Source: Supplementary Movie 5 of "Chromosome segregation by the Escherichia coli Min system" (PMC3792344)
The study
The authors combine computer simulations, biochemistry and live-cell microscopy to ask whether the Min proteins, known for their role in placing the division site, also act on the chromosome. They test how MinD and its mutants interact with DNA, with the membrane and with other Min proteins.

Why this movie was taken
It belongs to a set of time-lapse movies comparing wild-type MinD with a point mutant, R219D, in living cells. The cells are ΔminB E. coli (lacking their own MinC, MinD and MinE) that express EYFP-MinC together with MinD and MinE. Here 10 µM IPTG was used to induce MinD/MinE. The caption says "same as Movie 2", which implies wild-type MinD, but it does not repeat this. Single panel, greyscale: brightness is read here as EYFP-MinC fluorescence. 8 frames; the time between frames is not given. Scale bar 5 µm.

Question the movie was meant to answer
At this induction level of MinD/MinE, where is EYFP-MinC in the cells, and does its distribution change over time?

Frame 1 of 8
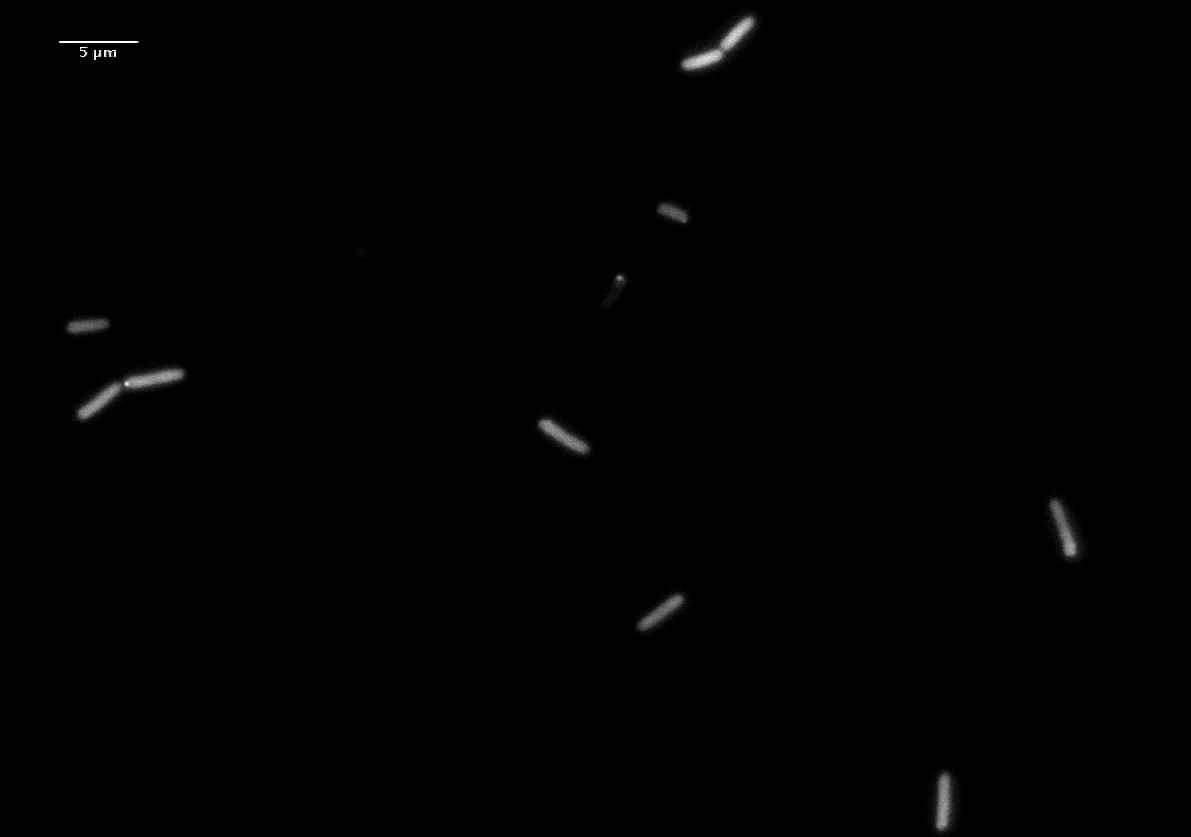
In *E. coli*, the Min system keeps the division ring away from the poles. MinD binds ATP, dimerises and docks on the inner membrane, where it recruits MinC, the inhibitor of FtsZ assembly. MinE displaces MinC and triggers MinD's ATP hydrolysis, releasing MinD to rebind elsewhere. In wild-type cells this cycle sends MinC and MinD from pole to pole, typically within about a minute, leaving the least inhibitor at midcell on average. Because MinC depends on MinD for its position, EYFP-MinC serves here as a passenger reporting where MinD can hold it. The experiment asks whether the MinD/MinE made at 10 µM IPTG, probably with wild-type MinD, is enough to gather MinC and move it.

At this moment most cells hold EYFP-MinC along their whole length, with no strong polar cap, so much of it is probably cytoplasmic or spread over membrane; this resolution cannot separate those, or exclude nucleoid association. A few cells are asymmetric: one rod is enriched at one pole, a very dim cell has a compact polar focus, and another has a spot at its junction with a neighbour. These could be Min assemblies or inert aggregates; only movement would tell. Total EYFP-MinC also varies markedly between cells.

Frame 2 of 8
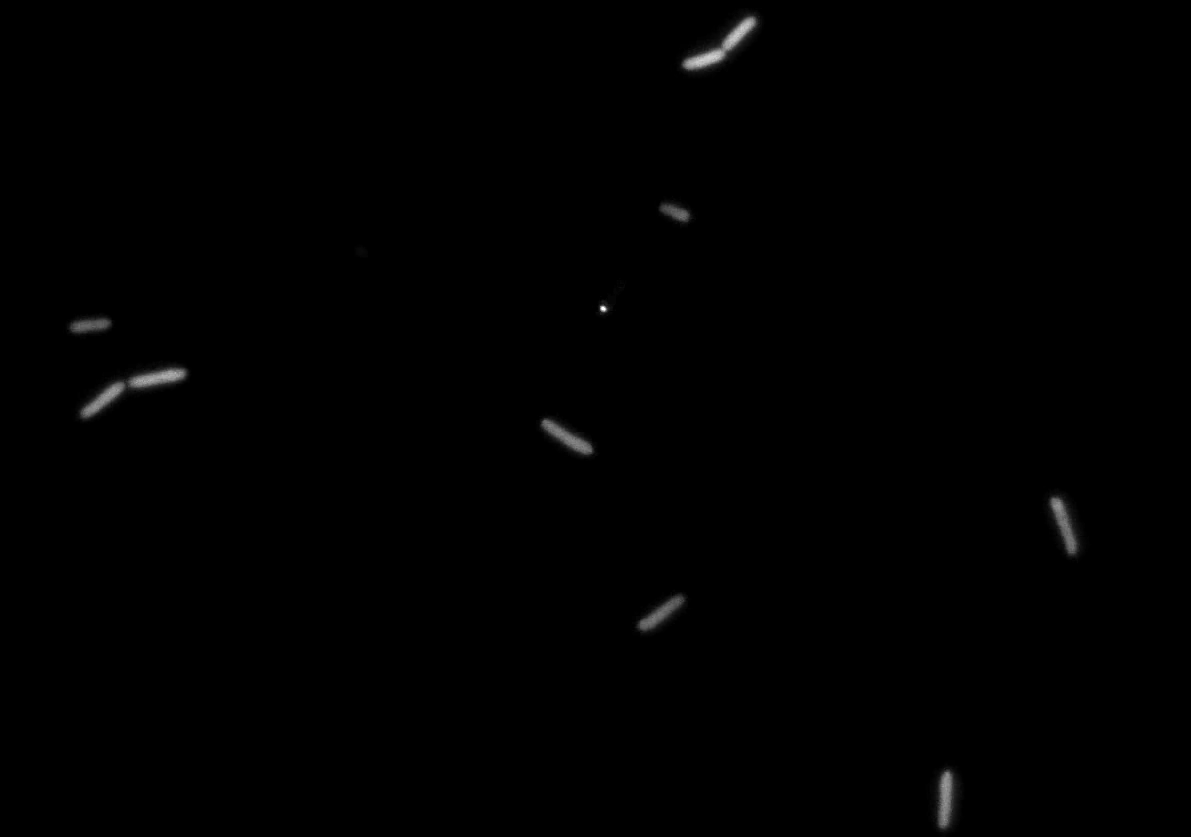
EYFP-MinC is not fixed in place: in some cells it has shifted toward the opposite pole, as expected if MinD is releasing from one end of the membrane and rebinding at the other with MinC attached. The rod that was enriched at one pole has lost that enrichment and is now slightly brighter at the other. In the very dim cell, the compact focus has gone from its first pole and a brighter one sits at the opposite end. That weakens the idea of an anchored aggregate, though a mobile clump remains possible, since a Min polar zone is usually a broader cap. The spot at the cell junction has also vanished, by dispersal or by leaving focus.

Several other rods show faint changes in which end is brighter, but most still hold EYFP-MinC along their length. Probably only a fraction of it is MinD-bound and moving, perhaps because MinD is limiting at 10 µM IPTG. Two frames cannot establish a repeating oscillation; a return to the first pole would.

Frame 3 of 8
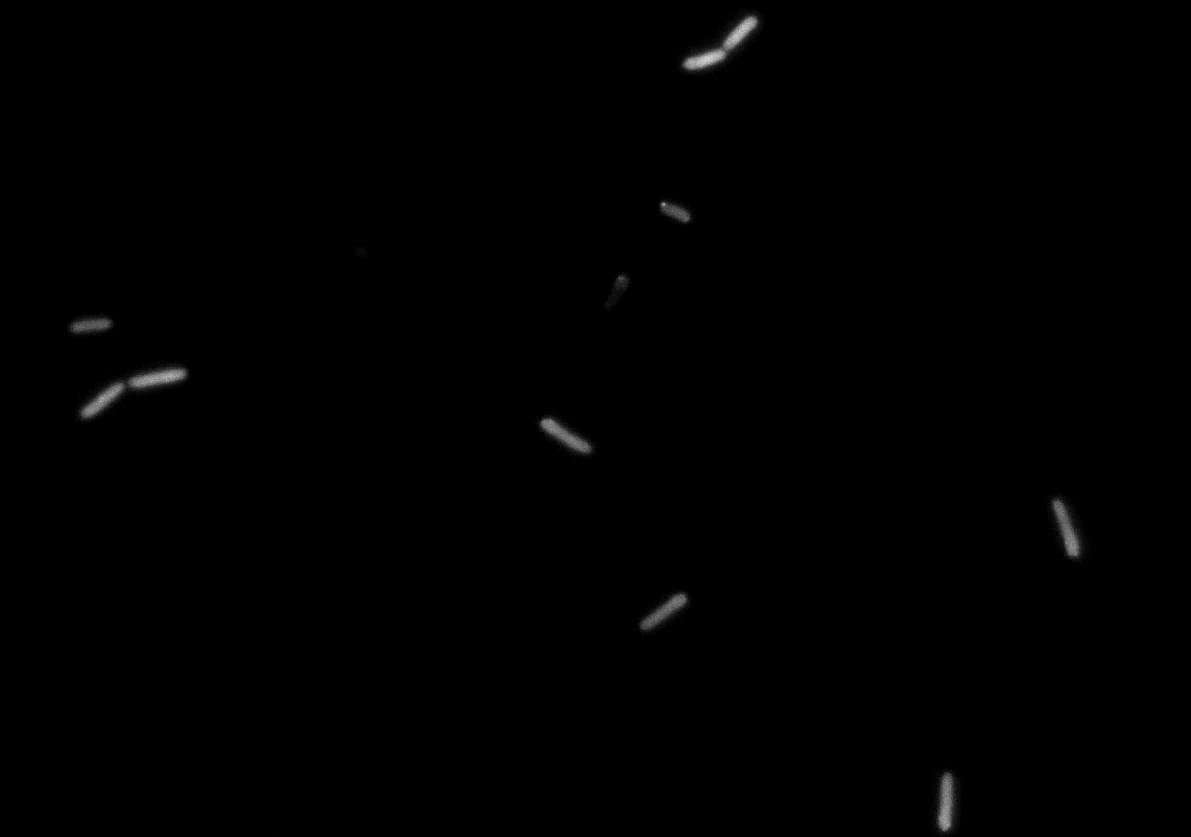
EYFP-MinC is now changing ends in several cells within the same frame step, as expected if each cell runs its own MinD/MinE cycle with a similar period. Four well-separated rods have reversed their bias: the end that was slightly brighter has dimmed and the opposite end has gained. MinE is probably stripping MinD from one polar membrane while released MinD recharges with ATP and rebinds at the other, recruiting MinC. These cells do not touch, so their shared timing probably reflects a frame interval close to their half period and not a signal between them. The contrast remains shallow, so much EYFP-MinC is still spread along the cell, consistent with MinD in short supply.

In the very dim cell, the intense focus has gone and EYFP-MinC forms a broader, weaker zone back at its first pole. This return supports oscillation and weakens the mobile-clump idea, though a clump leaving focus could explain the lost spot. The short rod has gained a pinpoint polar spot, too compact to call a Min cap. Without a frame interval, these reversals give no period.

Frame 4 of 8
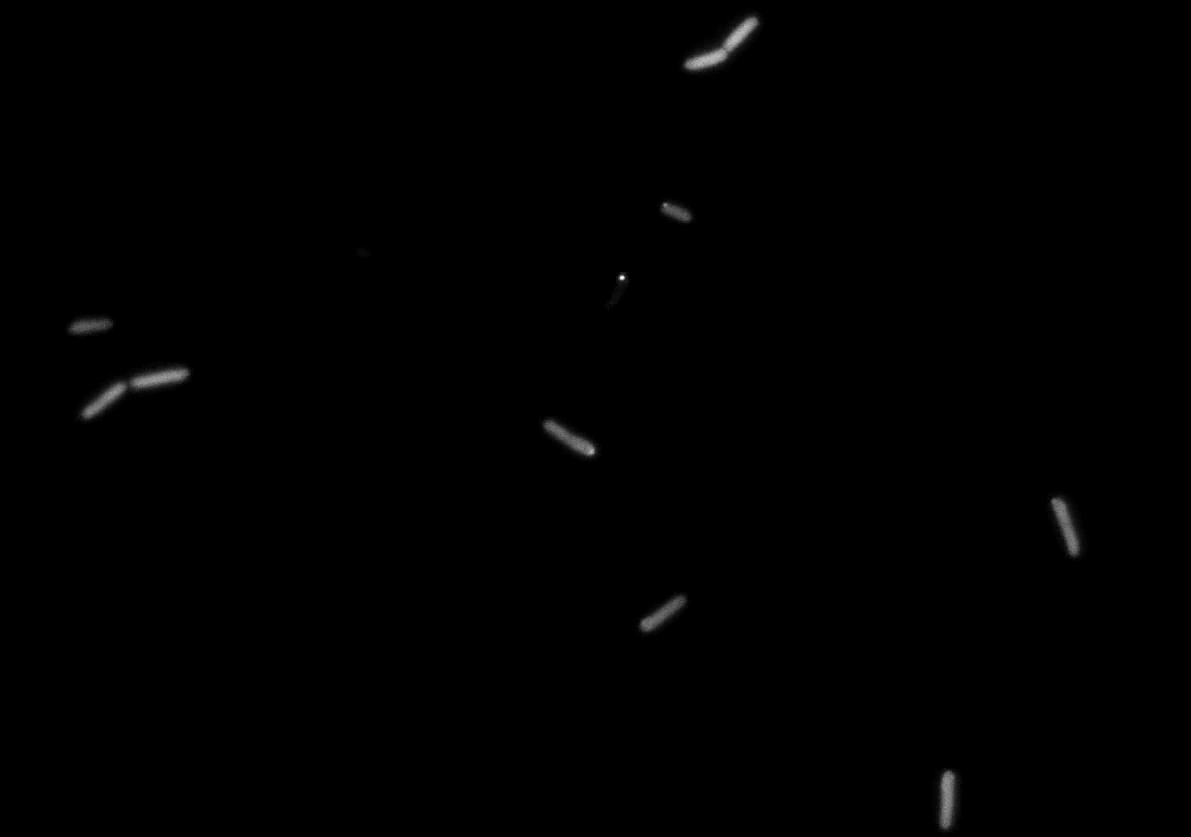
EYFP-MinC has changed ends again in the same well-separated rods, so their shifts now look like a repeating cycle rather than a one-off redistribution. In all four, the end favoured a frame ago has dimmed or narrowed and the other has gained, clearly in the two central rods and the lowest one, and more weakly in the rod at the field's edge. In the upper central rod the gain includes a compact bright patch at the very pole, so MinC can condense there even in a cell with a large dispersed pool. This fits MinE clearing MinD from one polar membrane while MinD-ATP rebuilds at the other, carrying MinC along. Reversal on successive frames could mean that the frame interval is near half a period, but sparse sampling could hide extra swings.

In the very dim cell, the broad polar zone has given way to an intense point at the same pole, while the rest of the cell is dimmer. MinD–MinC could have condensed there, but so compact a spot makes a mobile clump plausible again. The short rod's polar spot is weaker but still at the same pole, so it gives no evidence of oscillation.

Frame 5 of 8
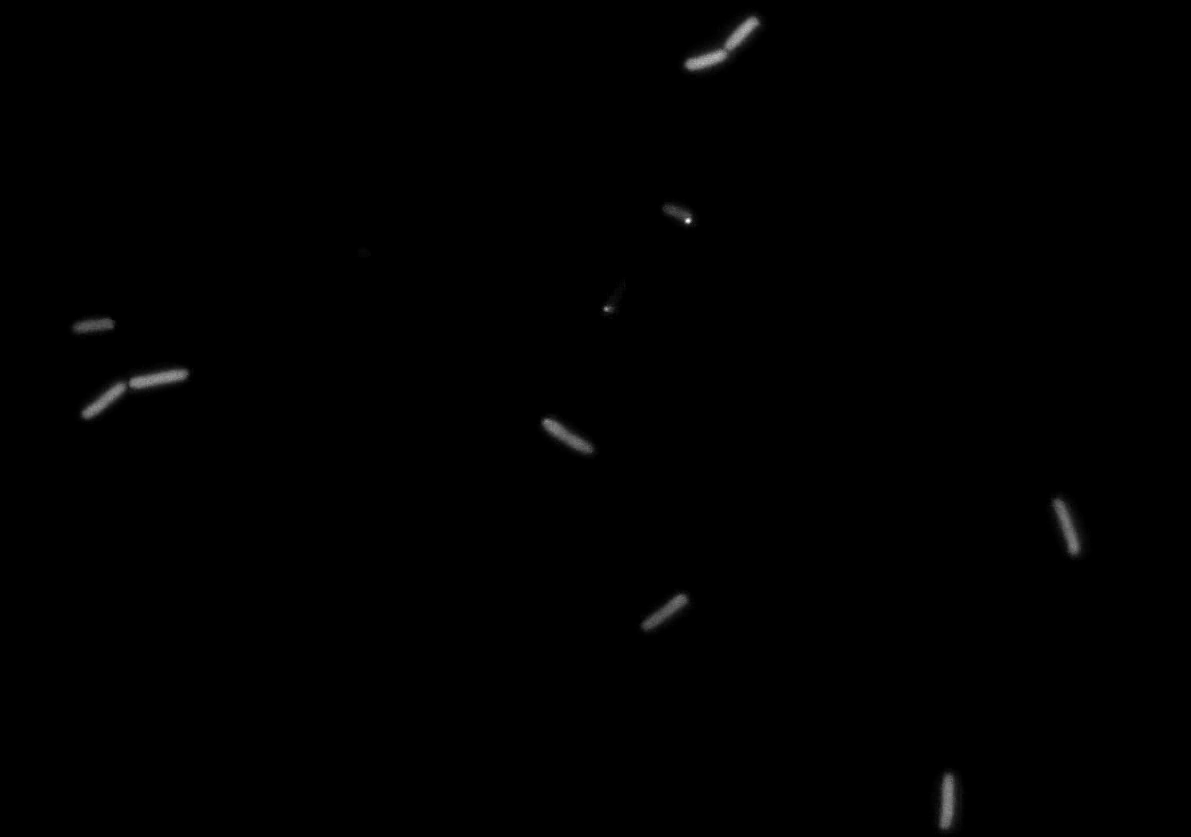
EYFP-MinC has gathered into an intense focus at one pole of the short rod, opposite its earlier faint spot, and the rest of that cell has dimmed more than its neighbours. This suggests that MinC was drawn out of the cell body onto a polar assembly, probably by MinD-ATP binding cooperatively to the membrane there. An inert clump drifting into focus would not readily explain the dimmer body. The earlier view that this cell shows no sign of oscillation now looks too cautious, although one transfer does not prove a cycle.

In the very dim cell, the focus has vanished from its pole and a weaker, less compact one sits at the opposite pole, again favouring disassembly and rebuilding over a fixed aggregate. The two central rods have reversed their shallow bias once more, extending their cycle. The brightest paired cells still hold EYFP-MinC almost evenly, perhaps because their MinC exceeds the MinD available to bind it.

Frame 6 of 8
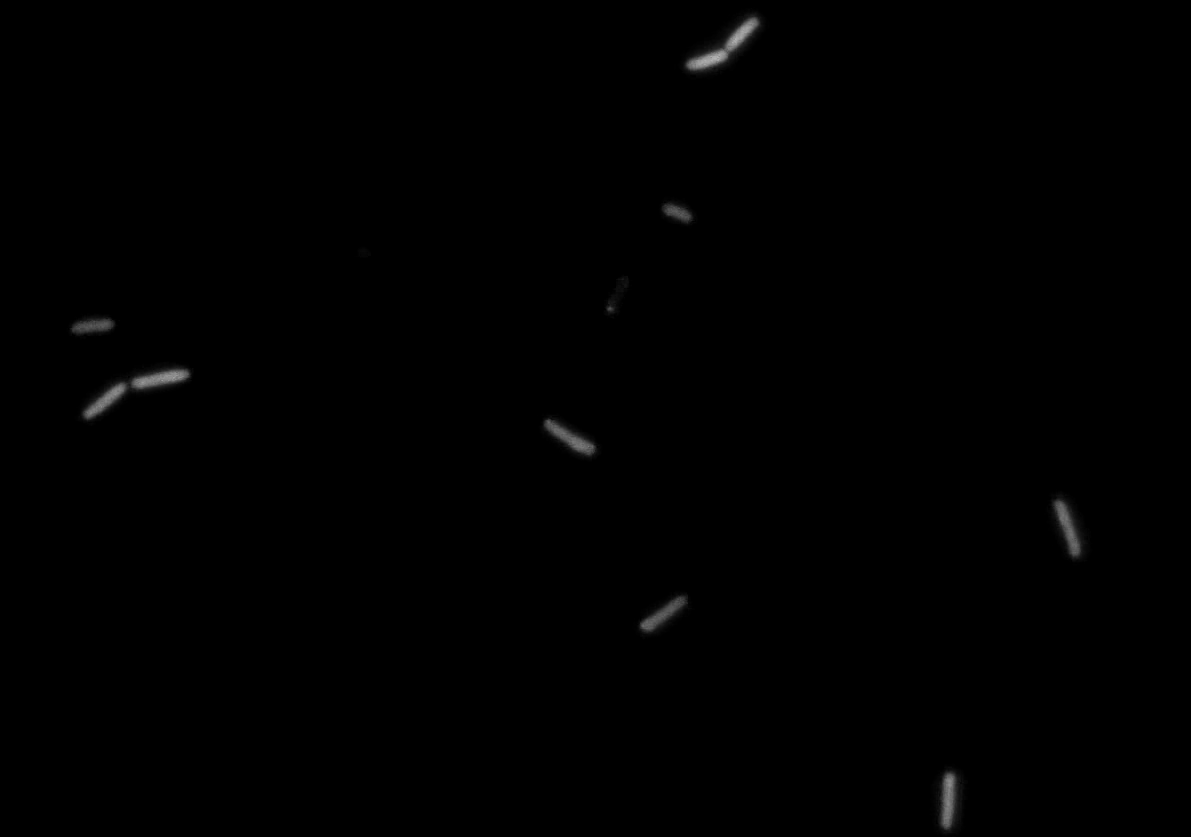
The short rod has dispersed its polar EYFP-MinC assembly. The intense focus is gone, no matching spot has formed at the other end, and the cell body has brightened again to a nearly even level. Recovery of the body along with loss of the focus suggests that MinC returned to the rest of the cell, probably as MinE displaced it and drove MinD off the polar membrane. A clump simply leaving focus would not readily explain that recovery. This shows reversible assembly, but not yet pole-to-pole oscillation in this cell.

The very dim cell is doing something similar more weakly: its focus has faded at the same pole while its body has become more visible. The two central rods have swapped their favoured ends yet again, extending their alternation and supporting a sustained MinD/MinE cycle. Their bias remains shallow, and the brightest paired cells still show no clear polar accumulation, so the extent of MinC relocation continues to differ between cells.

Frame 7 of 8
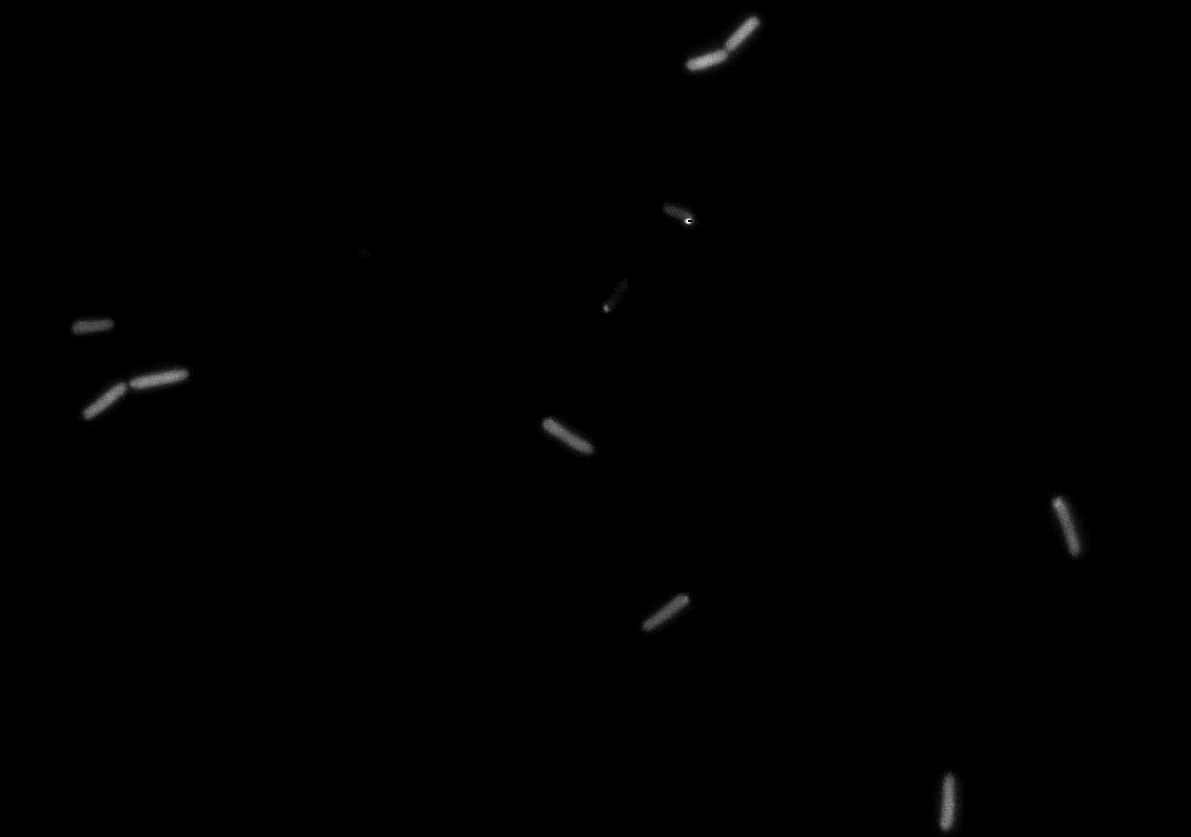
The short rod has rebuilt a polar EYFP-MinC assembly after its dispersal, at the same pole as two frames ago. The cell body has dimmed again, while the neighbours keep their brightness. Repeated gain at the pole with loss from the body suggests that MinC cycles between a dispersed pool and a polar site. MinD-ATP probably reaches a local density there at which it binds the membrane cooperatively and captures MinC until MinE clears it. The spot's dark notch is probably detector overflow, so its true intensity is unknown. It is still more compact than a usual Min cap, and I cannot show strict alternation between poles in this cell.

The two central rods have again exchanged their favoured ends, and so has the lowest rod, supporting a sustained MinD/MinE cycle. The rod at the field's edge has not reversed: from a nearly even state it has gathered EYFP-MinC more strongly at the pole it already slightly favoured, so its cycle has probably drifted against the sampling. The very dim cell has strengthened its focus without changing pole, and the brightest paired cells remain nearly even.

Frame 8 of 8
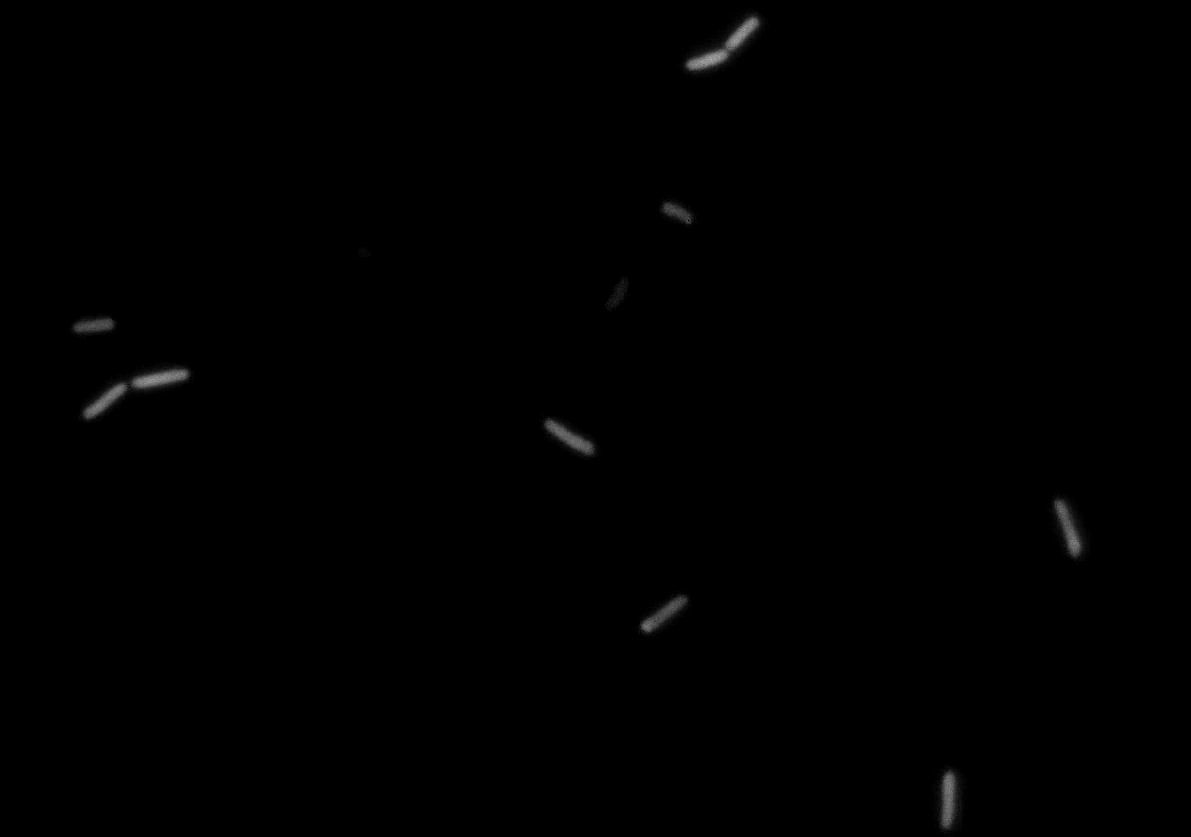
The Min cycle is still running at the end of the movie. EYFP-MinC has exchanged ends clearly in the lower central rod, the rod at the field's edge and the lowest rod. The upper central rod has lost its bias and is now nearly even, perhaps caught between swings. The lone rod near the far pair also seems to shift its bias. MinE is probably clearing MinD from one polar membrane as MinD-ATP rebuilds at the other, bringing MinC.

The short rod has lost its intense focus again, and its body has brightened to a nearly even level; the faint mark left at that pole lies where the overflow notch was and may be a video remnant. This second dispersal strengthens the case for reversible assembly, though no matching opposite focus has formed. The very dim cell has likewise lost its focus, and its body is more visible.

At 10 µM IPTG, then, EYFP-MinC relocates repeatedly in many cells, but mostly as a shallow bias over a large dispersed pool; the brightest pairs stay nearly even. Limiting MinD relative to MinC would explain this, but MinD is not measured here.

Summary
MinD-ATP binds the inner membrane and captures the division inhibitor MinC; MinE displaces MinC and releases MinD to rebind elsewhere. EYFP-MinC therefore reports where MinD holds it. Only frame numbers are available as times.

In frame 1 most cells held EYFP-MinC along their length. Four separate rods, each about 3.5 µm long, then exchanged their slightly brighter end. The lower central rod and the lowest rod changed ends at every frame, although the lowest was nearly even in frame 5. The upper central rod did so through frame 7, with a compact polar patch in frame 4, and was nearly even in frame 8. The rod at the field's edge reversed early, became nearly even in frames 4 to 6, then favoured opposite ends in frames 7 and 8.

The very dim cell moved a focus or zone between poles in frames 1 to 5, kept its focus at one pole in frames 5 to 7 and lost it in frame 8. The short rod built foci at the same pole in frames 5 and 7, while its body dimmed, and dispersed them in frames 6 and 8. The brightest pairs stayed nearly even.

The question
At 10 µM IPTG most EYFP-MinC is spread along the cells, with shallow polar bias in several rods and compact polar foci mainly in two dim cells. Its distribution does change. The central rods favour one end in odd frames and the other in even frames, except that the upper one is nearly even in frame 8; their brighter end typically exceeds the other by 10–25%. In the companion R219D movie, whose induction level is not stated, isolated rods show no comparable swings, so these changes exceed measurement noise. Relocation is clear, but regular oscillation is only supported, because sampling is sparse and the interval unknown. Spread signal cannot be assigned to cytoplasm, membrane or nucleoid.

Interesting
First, the strongest gathering occurs in dim cells, while the brightest stay even. Excess MinC over MinD could explain this. But the lone rod, about as dim as the short one, forms no focus, so brightness is not the whole story and confidence is low to moderate. Measuring labelled MinD and EYFP-MinC in the same cells, or titrating each separately, would test it.

Second, the short rod, about 2 µm long, appears to rebuild its focus without strict pole-to-pole alternation. In other work, short cells with overexpressed MinD and MinE switch the proteins irregularly between halves (PMC3854456), and this might be similar. Confidence is low, since swings may be missed between frames. Fast imaging of cells sorted by length would decide.

Third, Min assemblies here can be point-like rather than cap-like, yet they disperse, with the body recovering in the short rod. They may be dense MinD–MinC clusters on a small membrane patch. Reversibility is fairly convincing; composition is a guess. Two-colour imaging with MinD, photobleaching recovery, and a strain without MinE would test it.

